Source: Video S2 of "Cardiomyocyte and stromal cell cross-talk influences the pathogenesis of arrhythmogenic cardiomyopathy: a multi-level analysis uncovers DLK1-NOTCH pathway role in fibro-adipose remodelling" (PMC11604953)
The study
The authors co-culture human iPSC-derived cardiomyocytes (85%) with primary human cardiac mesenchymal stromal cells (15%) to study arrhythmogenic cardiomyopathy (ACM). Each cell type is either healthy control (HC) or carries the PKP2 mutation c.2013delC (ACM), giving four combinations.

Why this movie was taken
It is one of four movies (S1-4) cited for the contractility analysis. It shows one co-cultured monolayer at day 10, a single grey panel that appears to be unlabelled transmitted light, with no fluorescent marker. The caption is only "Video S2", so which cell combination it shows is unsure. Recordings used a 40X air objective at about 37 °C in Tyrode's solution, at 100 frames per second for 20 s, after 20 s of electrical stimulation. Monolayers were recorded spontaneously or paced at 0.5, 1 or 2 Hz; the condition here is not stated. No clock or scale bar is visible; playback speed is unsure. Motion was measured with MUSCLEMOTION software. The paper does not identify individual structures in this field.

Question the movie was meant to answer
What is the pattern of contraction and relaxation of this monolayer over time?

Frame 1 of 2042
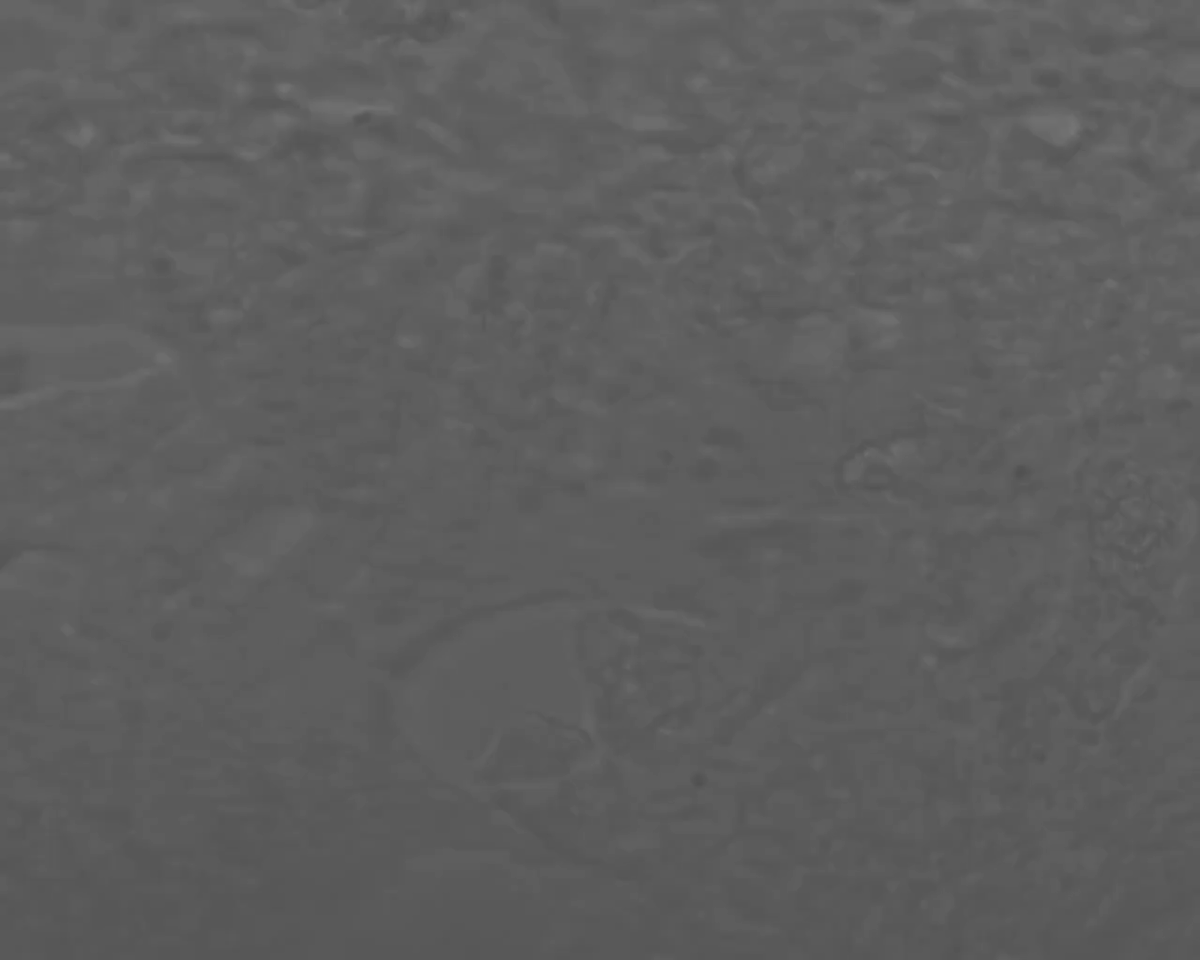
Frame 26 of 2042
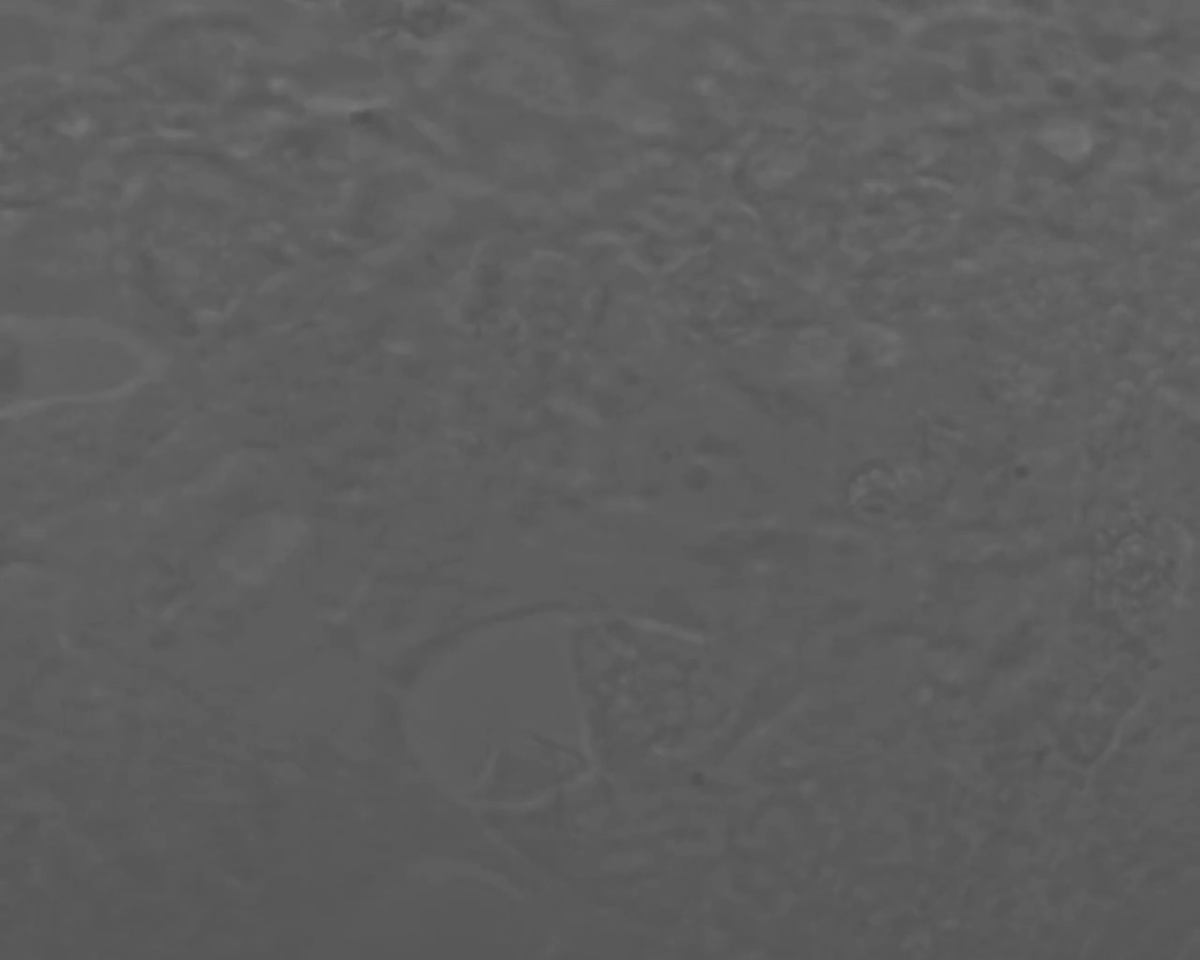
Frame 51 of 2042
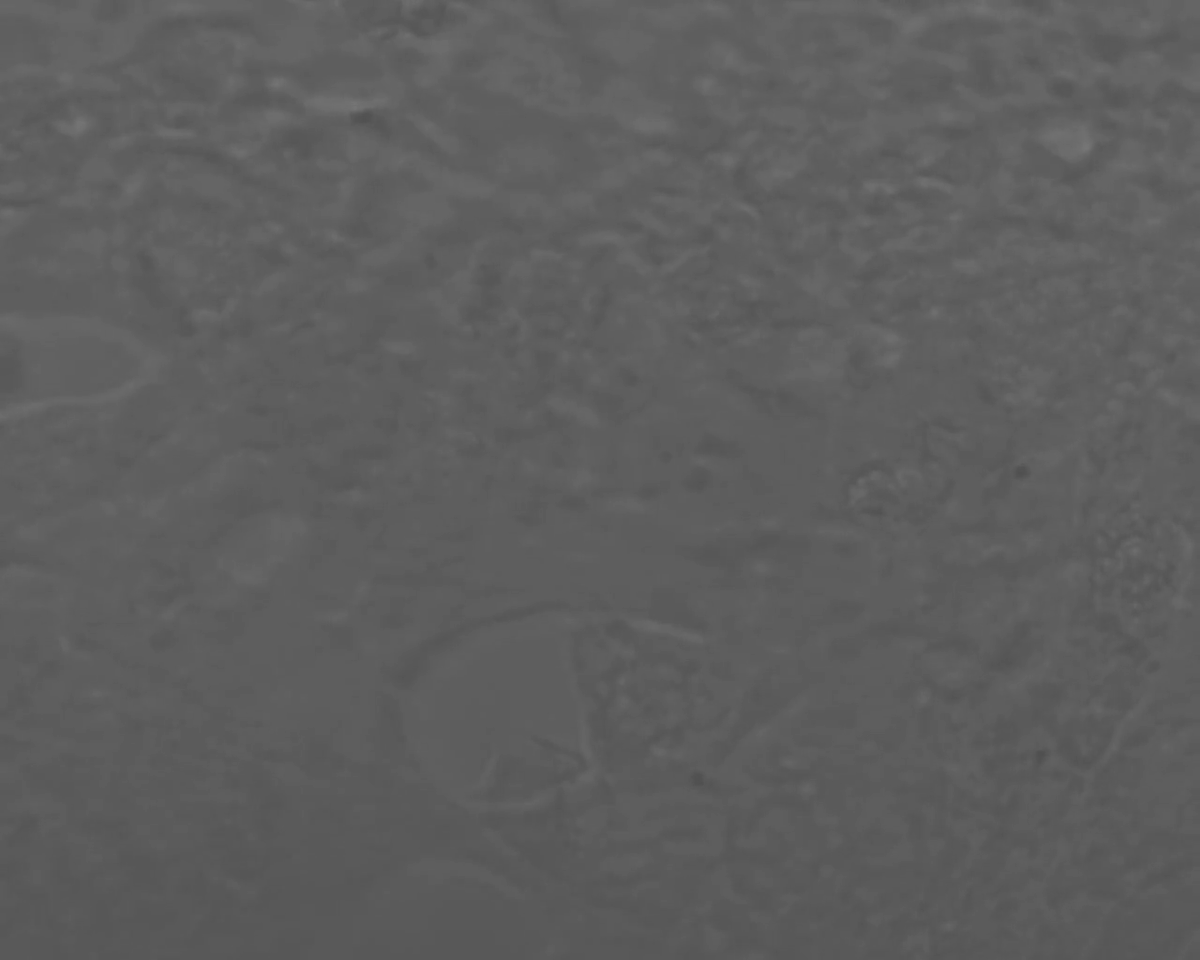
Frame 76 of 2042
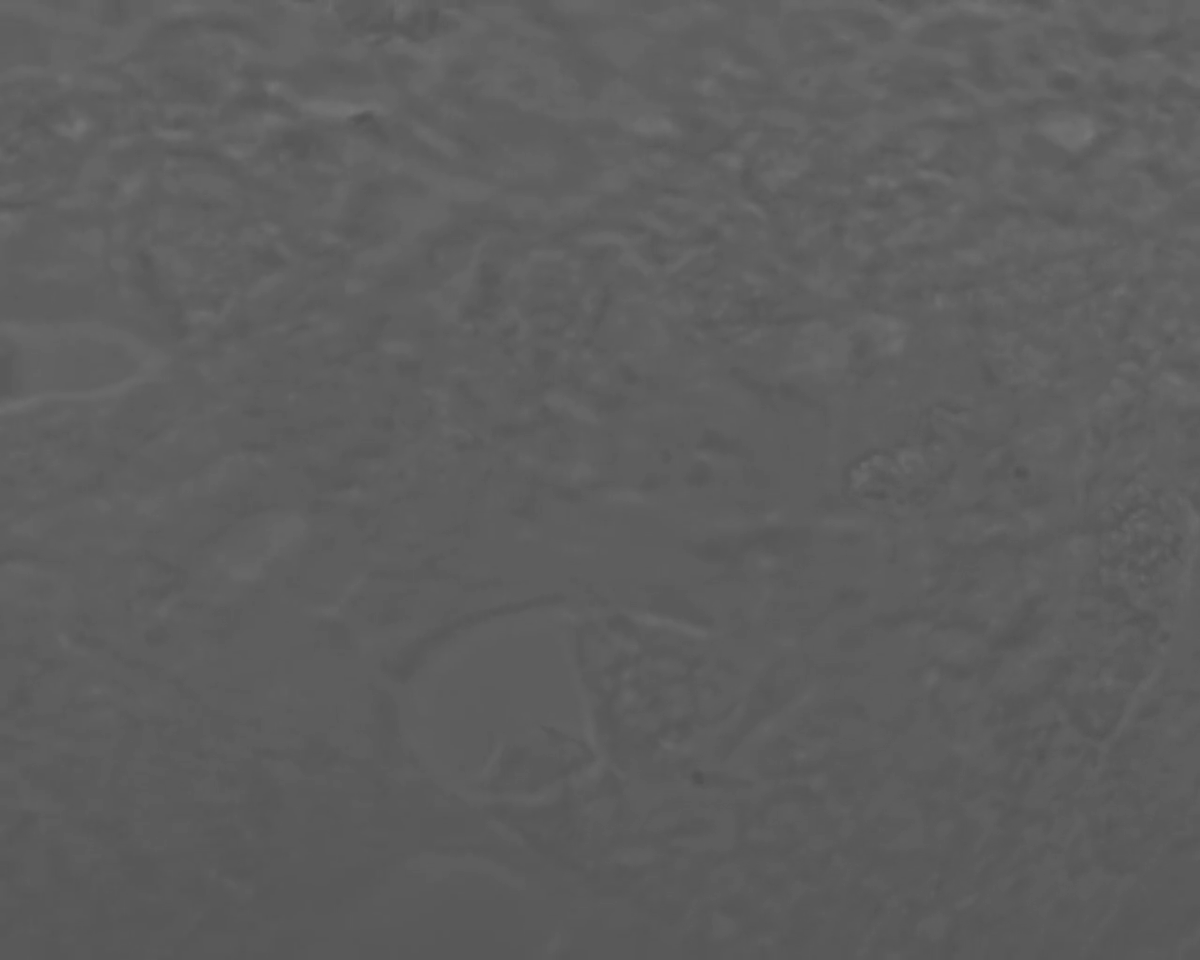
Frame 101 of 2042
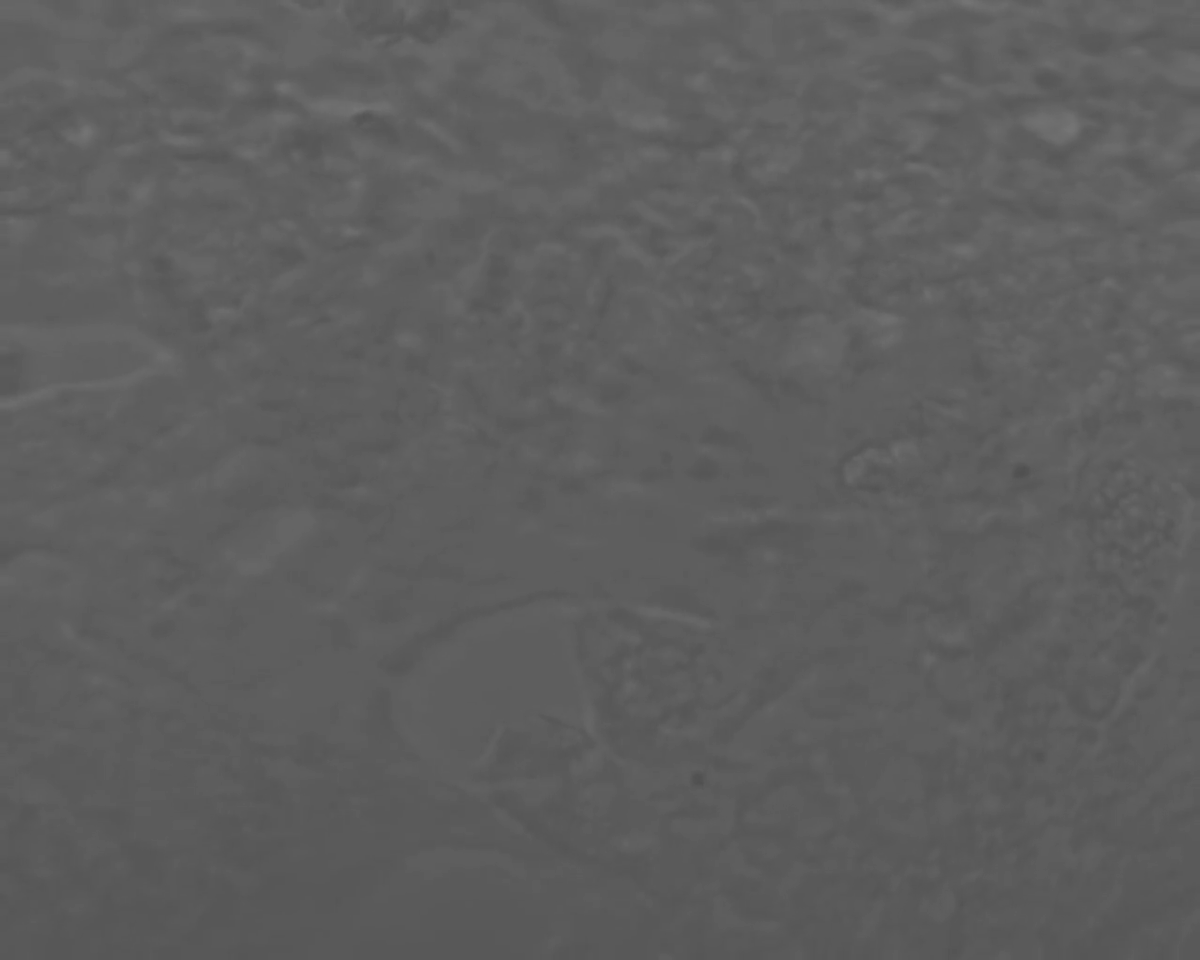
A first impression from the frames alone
Neighbouring regions peak about 0.1 s apart, so the sheet deforms along one path and recovers along another. Tracking in the notes has the cells at the narrow opening still moving inward at frame 101, when the granular cells have stopped. In frames 408 and 1803 the opening is still long and tapered although the granular cells are already relaxing. In frames 486 and 1081, late in shortening, it looks shorter. A lag near 0.1 s is a large part of the twitch. A 40X field is probably only a few hundred micrometres wide, so conduction at speeds usual for iPSC-cardiomyocyte sheets should cross it much faster. Inference: the late side may have a longer twitch, may be a viscoelastic or stromal region towed by its neighbours, or may be activated through a slow or winding path. Local slow conduction would matter for arrhythmogenic cardiomyopathy.

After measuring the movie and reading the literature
Neighbouring heart-cell patches peak a tenth-second apart
In one lab-grown sheet of beating heart cells, three patches beside a gap reached their peak about 0.1 second after the opposite side in 19 of 19 beats; pulling between neighbouring patches is the likeliest cause, but delayed activation was not ruled out.

What cannot be tested comes first: nothing in this movie shows when cells are electrically activated or which are stromal, so the cause below is inference. One onset test that I first relied on also failed its control.

Seen: three patches round the narrow opening at the left edge of one field peak 0.07-0.13 s after the granular cells at the right edge, in 19 of 19 beats at 1 Hz. The lag persists in local strain, survives removal of whole-field translation and repeats in odd and even beats. A synthetic synchronous beat gave no lag and an injected 0.1 s lag was recovered. Subtracting an affine fit removes the left-right gradient, though this also subtracts real deformation, and one shared time course carries 96% of displacement variance. Outward and return paths differ.

The phases of the twitch point in two directions. At the tip and just below the opening, motion starts close to that of the right side (15 of 19 and 19 of 19 beats within 4 frames). Above the opening it starts late, in 18 of 19 beats. The tip first moves opposite to its later course in 18 of 19 beats; the others do so in 13 and 7. At the tip and above, the lag shrinks from rise to relaxation in 19 of 19 beats, which a pure delay does not do; below, compared with the central granular cells, it shrinks in only 1 of 19. A simple delayed copy of the granular trace fits well (R2 0.93-0.99).

My best reading is that coupled patches of unequal strength or anchorage pull on one another beside a free edge (about 55%). Late activation remains possible (about 20%), although it would need a speed far below the 9-11 cm/s of control monolayers.

Comparable spread appears in 2 of 3 other movies, S1 and S3, and not in the first four beats of S4. Genotypes are unlabelled, so nothing is claimed about the mutation or about ACM.

The source paper plots one trace per monolayer in Fig. 3 and Figs S1-S3, with no regional timing. The phenomenon is in print: PMC9299844 reports differing timing in adjacent squares of hiPSC-cardiomyocyte monolayers despite identical action potentials, and PMC7511828 shows that contraction order need not follow excitation order. Only the co-culture setting and the phase-by-phase description are new. A calcium or voltage recording of this edge would decide the cause.

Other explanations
(1) Late electrical activation of the left patches by slow or winding conduction, about 20%. For: late onset at above; shifted-copy R2 0.93-0.99; stretch before shortening is also a sign of late activation. Against: the lag shrinks in 19/19 beats at tip and above; 0.1 s across a field I estimate at about 150 micrometres (inferred from camera and 40X) means about 0.15 cm/s, against 9-11 cm/s in control iPSC monolayers.
(2) Passive viscoelastic or stromal edge towed by neighbours, about 15%. For: early onset at two sites. Against: opposite first movement at the tip, 18/19 beats.
(3) Longer twitch on the late side, about 8%. Against: 50% duration is 8 frames shorter at tip and above, about equal below.
(4) Artefact, <2%. Against: controls, split halves, strain, near-synchrony in S4.

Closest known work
PMC9299844 (opened), nearest. Same: hiPSC-cardiomyocyte monolayers, MUSCLEMOTION per 100-micrometre square; adjacent squares differ in start time and duration; shortening beside elongation and delayed transients in a rigid-substrate model. Differs: that report concerns hiPSC-cardiomyocyte monolayers, not a PKP2/stromal co-culture. Left as new: only this setting, plus direction reversal and phase-by-phase lags in one field.
PMC7511828 (opened): contraction order need not follow excitation order; suggests passive stretch. Differs: larger field, spontaneous or point pacing.
PMC12141862 (opened): strain in cardiomyocyte/fibroblast co-culture; I saw no regional lag in the passages read.
PMC7844414 (opened): conduction velocity only.
PMC8828557 and PMC11041734 (not opened; openings of abstracts): PKP2 iPSC models.

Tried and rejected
WITHDRAWN: 'motion begins within 10 ms everywhere' (0.15 qpx), shown by a check to lie within tracker noise. NARROWED: reversal block fraction (45%), because a synthetic delay alone gives 23%. Rejected: longer twitch at tip and above. Whole-field translation rejected as cause; affine removal is ambiguous and came out against a column gradient. One shared time course holds 96% of displacement variance, 88-92% with sites weighted equally, so asynchrony is a minor component. view_frames at gain 3 saturated. Not possible here: voltage or calcium onset, stromal or troponin staining, genotype assignment.

